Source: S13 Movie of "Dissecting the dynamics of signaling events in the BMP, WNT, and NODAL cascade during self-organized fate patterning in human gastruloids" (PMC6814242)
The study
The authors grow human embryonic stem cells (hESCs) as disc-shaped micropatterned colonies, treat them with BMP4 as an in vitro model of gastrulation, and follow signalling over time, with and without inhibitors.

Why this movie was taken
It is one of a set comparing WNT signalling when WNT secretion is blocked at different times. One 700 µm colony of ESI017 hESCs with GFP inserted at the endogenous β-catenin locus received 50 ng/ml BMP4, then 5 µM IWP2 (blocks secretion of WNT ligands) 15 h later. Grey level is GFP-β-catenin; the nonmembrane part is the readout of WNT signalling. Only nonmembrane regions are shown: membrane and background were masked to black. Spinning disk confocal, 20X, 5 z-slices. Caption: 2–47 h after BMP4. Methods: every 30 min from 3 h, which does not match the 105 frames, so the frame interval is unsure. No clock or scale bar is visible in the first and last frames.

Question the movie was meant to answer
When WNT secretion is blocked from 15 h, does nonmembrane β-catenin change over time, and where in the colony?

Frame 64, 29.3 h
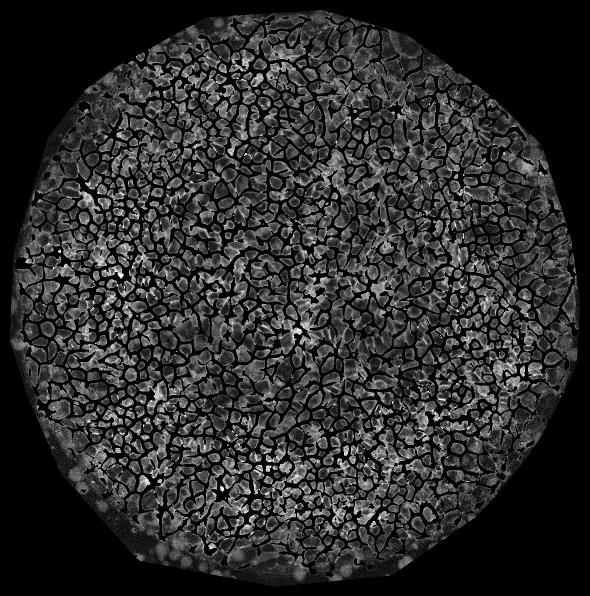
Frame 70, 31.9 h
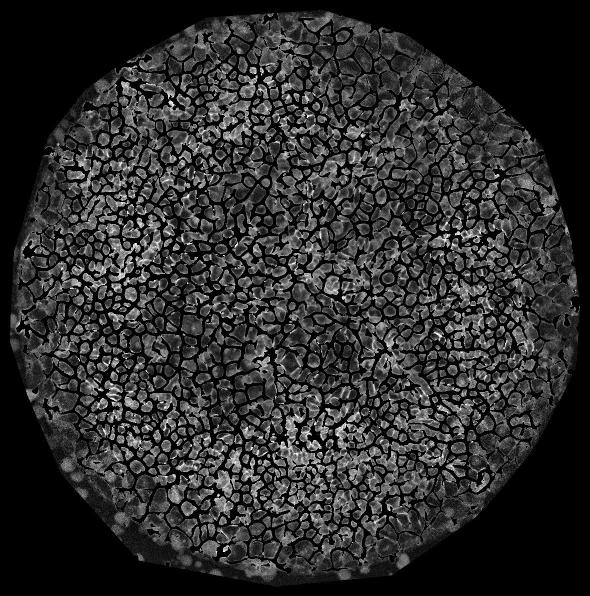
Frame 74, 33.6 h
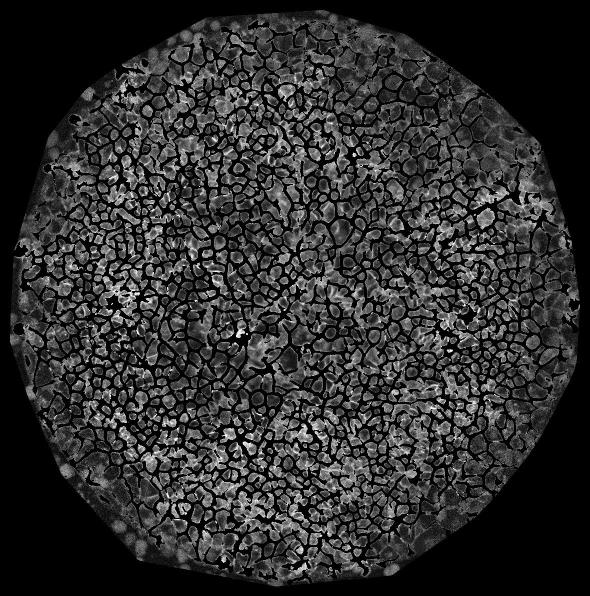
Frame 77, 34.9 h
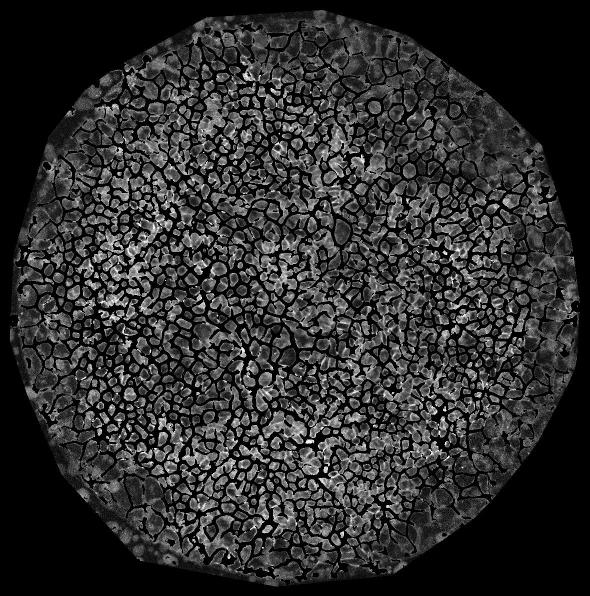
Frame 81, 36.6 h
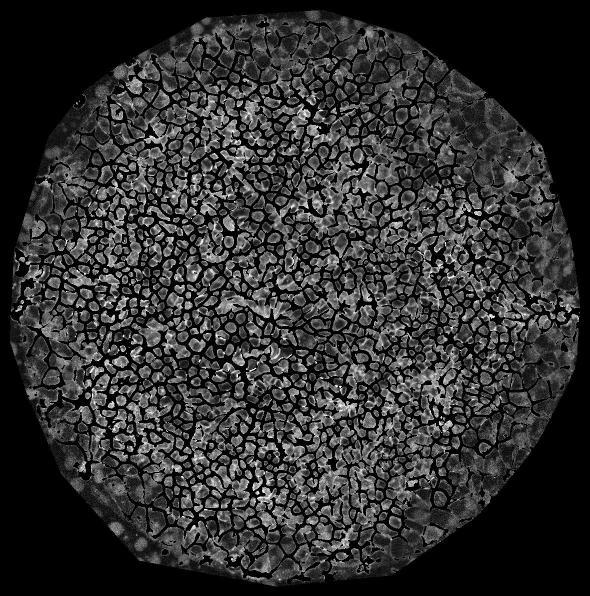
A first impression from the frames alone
Nonmembrane β-catenin keeps advancing from edge to centre for a day after WNT secretion is blocked. The frames show the outer band brighten first, forming a broken horseshoe by 31.9 h. The intermediate zone follows at about 33–35 h, and the centre matches the band by about 40 h. The earlier notes estimate 20–25 µm per hour and a final rise of about 40%. IWP2 was added at 15 h, before any ordered domain was visible, so fresh ligand relay from cell to cell is not an obvious driver of the movement. Inference: ligand secreted before 15 h, incomplete Porcupine block, an inward NODAL or other signal, or a density-driven change could time the front. Cells also pack more tightly as it passes, so it may not be purely a WNT front.

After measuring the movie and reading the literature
Β-catenin brightening moves inward despite WNT-secretion block
After WNT secretion was blocked 15 hours into the experiment, β-catenin outside the cell membranes still rose first in an outer band and then deeper in the colony; the paper itself reports and plots this, and local cell packing rises in much the same order.

Mechanism cannot be tested with these movies: there is one GFP channel, no nuclear marker and no WNT target readout. What can be tested is whether β-catenin brightening still moves inward when WNT secretion is blocked with IWP2 at 15 h.

In the one colony filmed this way, it does as a ring average. Nonmembrane GFP-β-catenin was up 17% in the 95-155 µm band at 29-31 h, when the zone deeper than 250 µm was up 5%; by 39-41 h the figures were 27% and 23%. In cell cores away from the masked membranes, the band leads the 200-270 µm zone by 20.5% (95% interval 13 to 27), and the deep zone then gains 25% more than the band (15 to 34). Half-rise times suggest about 20-27 µm/h, but single sectors are patchy (6 of 12 put the centre after the band) and the delay itself is poorly fixed.

The same sign appears in 3 of 3 movies without BMP inhibition (S14, S15, S12), although S15 is weak, with the catch-up interval including zero. In 2 of 2 BMP-inhibited movies (S9, S10) the deep zone never catches up.

The source paper already reports this. It plots ring and centre (Fig 5H), front position (Fig 5I) and radial profiles (S6F) for IWP2 at 15 h, and concludes that later secretion sets the level but not the spread of WNT activity. Its Discussion favours ligand made before the block and raises competence as an alternative. The finding is correct and not new.

The first reader's density caveat stands. A packing proxy correlates with core β-catenin in 6 of 6 movies (r = 0.78-0.90). With a linear density term, the late catch-up in this colony vanishes and reverses (-15%, -20 to -3), though a small early band excess remains (6.6%, 2 to 14). It survives adjustment in 1 of 4 BMP movies (S14), is unclear in S12 and reverses in S13 and S15. The proxy comes from the same mask as the signal, so this adjustment may over-correct; it shows only that a density-independent front has not been demonstrated here. The authors did not density-normalise live β-catenin.

NODAL is an unlikely driver in this condition: IWP2 at 20 h or earlier stops the NODAL wave (Fig 6B), although NODAL inhibition confines the WNT peak (Fig 5J). BRA is absent with IWP2 at 15 h (Fig 9B). I infer some WNT dependence because amplitude follows IWP2 timing; old ligand, changed competence and packing remain open as the timer. A nuclear marker, z-stacks and a TCF target readout would decide.

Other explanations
1. Packing or thickness wave that drives or shares the signal (0.45 as a major contributor). For: a density proxy (centres of unmasked regions) correlates with core β-catenin at r = 0.85 (S13), 0.78 (S14), 0.89 (S15), 0.90 (S12), 0.81 (S10), 0.79 (S9), in 6 of 6 movies. In S13 the proxy shows the same order (early band excess 17%, 10 to 24; late deep catch-up 50%, 44 to 58), and after a linear density term the late catch-up turns to -15% (-20 to -3), though the early band excess stays at 6.6% (2 to 14). Adjusted late catch-up is positive beyond zero in 1 of 4 BMP movies (S14, 19%, 11 to 37), unclear in S12 (9%, -1 to 24), reversed in S13 and S15. Live β-catenin was not density-normalised by the authors (S9 Fig). Against: the proxy shares the membrane mask, so adjustment may over-correct; S14 survives; amplitude follows IWP2 timing; in one earlier experiment tracked cells show no regional difference in division (S5B Fig). 2. Incomplete Porcupine block (0.2). Against: BRA abolished and NODAL wave prevented at 20 h or earlier. 3. Inward NODAL (0.1). For: SB confines the peak to the rim (Fig 5J). Against: IWP2 in the first 20 h stops the NODAL wave (Fig 6B), yet this front moves. 4. Cells carrying signal inward (<0.05): radial displacements mostly within 60 µm (Fig 4, S5E). 5. Mask leakage, focus or bleaching as sole cause (0.05): cores show the same order; bleaching would dim. (Rivals overlap; figures need not sum to 1.)

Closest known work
PMC6814242 (source; opened): the same finding in the same condition, N >= 5. Nothing of the observation is left as new; only the packing correlation and density adjustment here are not in the parts I read. PMC8789905 (Nodal short-range relay; opened by passages): an inward-spreading signal in the same model, but NODAL and by transcriptional relay. The WNT-treated micropattern E-cadherin/EMT wave is known to me only through the source's ref 61: an apparent inward WNT wave not blocked by WNT-secretion inhibition, but with exogenous WNT. PMC12713756 (optogenetic LRP6 with endogenous WNT secretion blocked; abstract only, not opened): density shifts the WNT competence window. PMC6234031 (WNT memory; abstract only, not opened): related idea, not this front.

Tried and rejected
Repeated or spliced frames: none found; jumps at frames 43 and 72 do not explain the order. Membrane-halo leakage: rejected as sole cause using pixels >=3 px from the mask. Saturation: negligible. The 25th percentile of nonmembrane pixels was not used because the mask changes. Single-sector timing and the half-rise bootstrap were too noisy for a speed or for a claim in every direction; a check failed numerically after S13 and was replaced by a two-window contrast in all six movies. Derivative lags between density and β-catenin differ in sign between rings, so no causal order is claimed. A front independent of density was not shown for S13: the adjusted late catch-up came out against it. Cell-area medians were computed but not used.

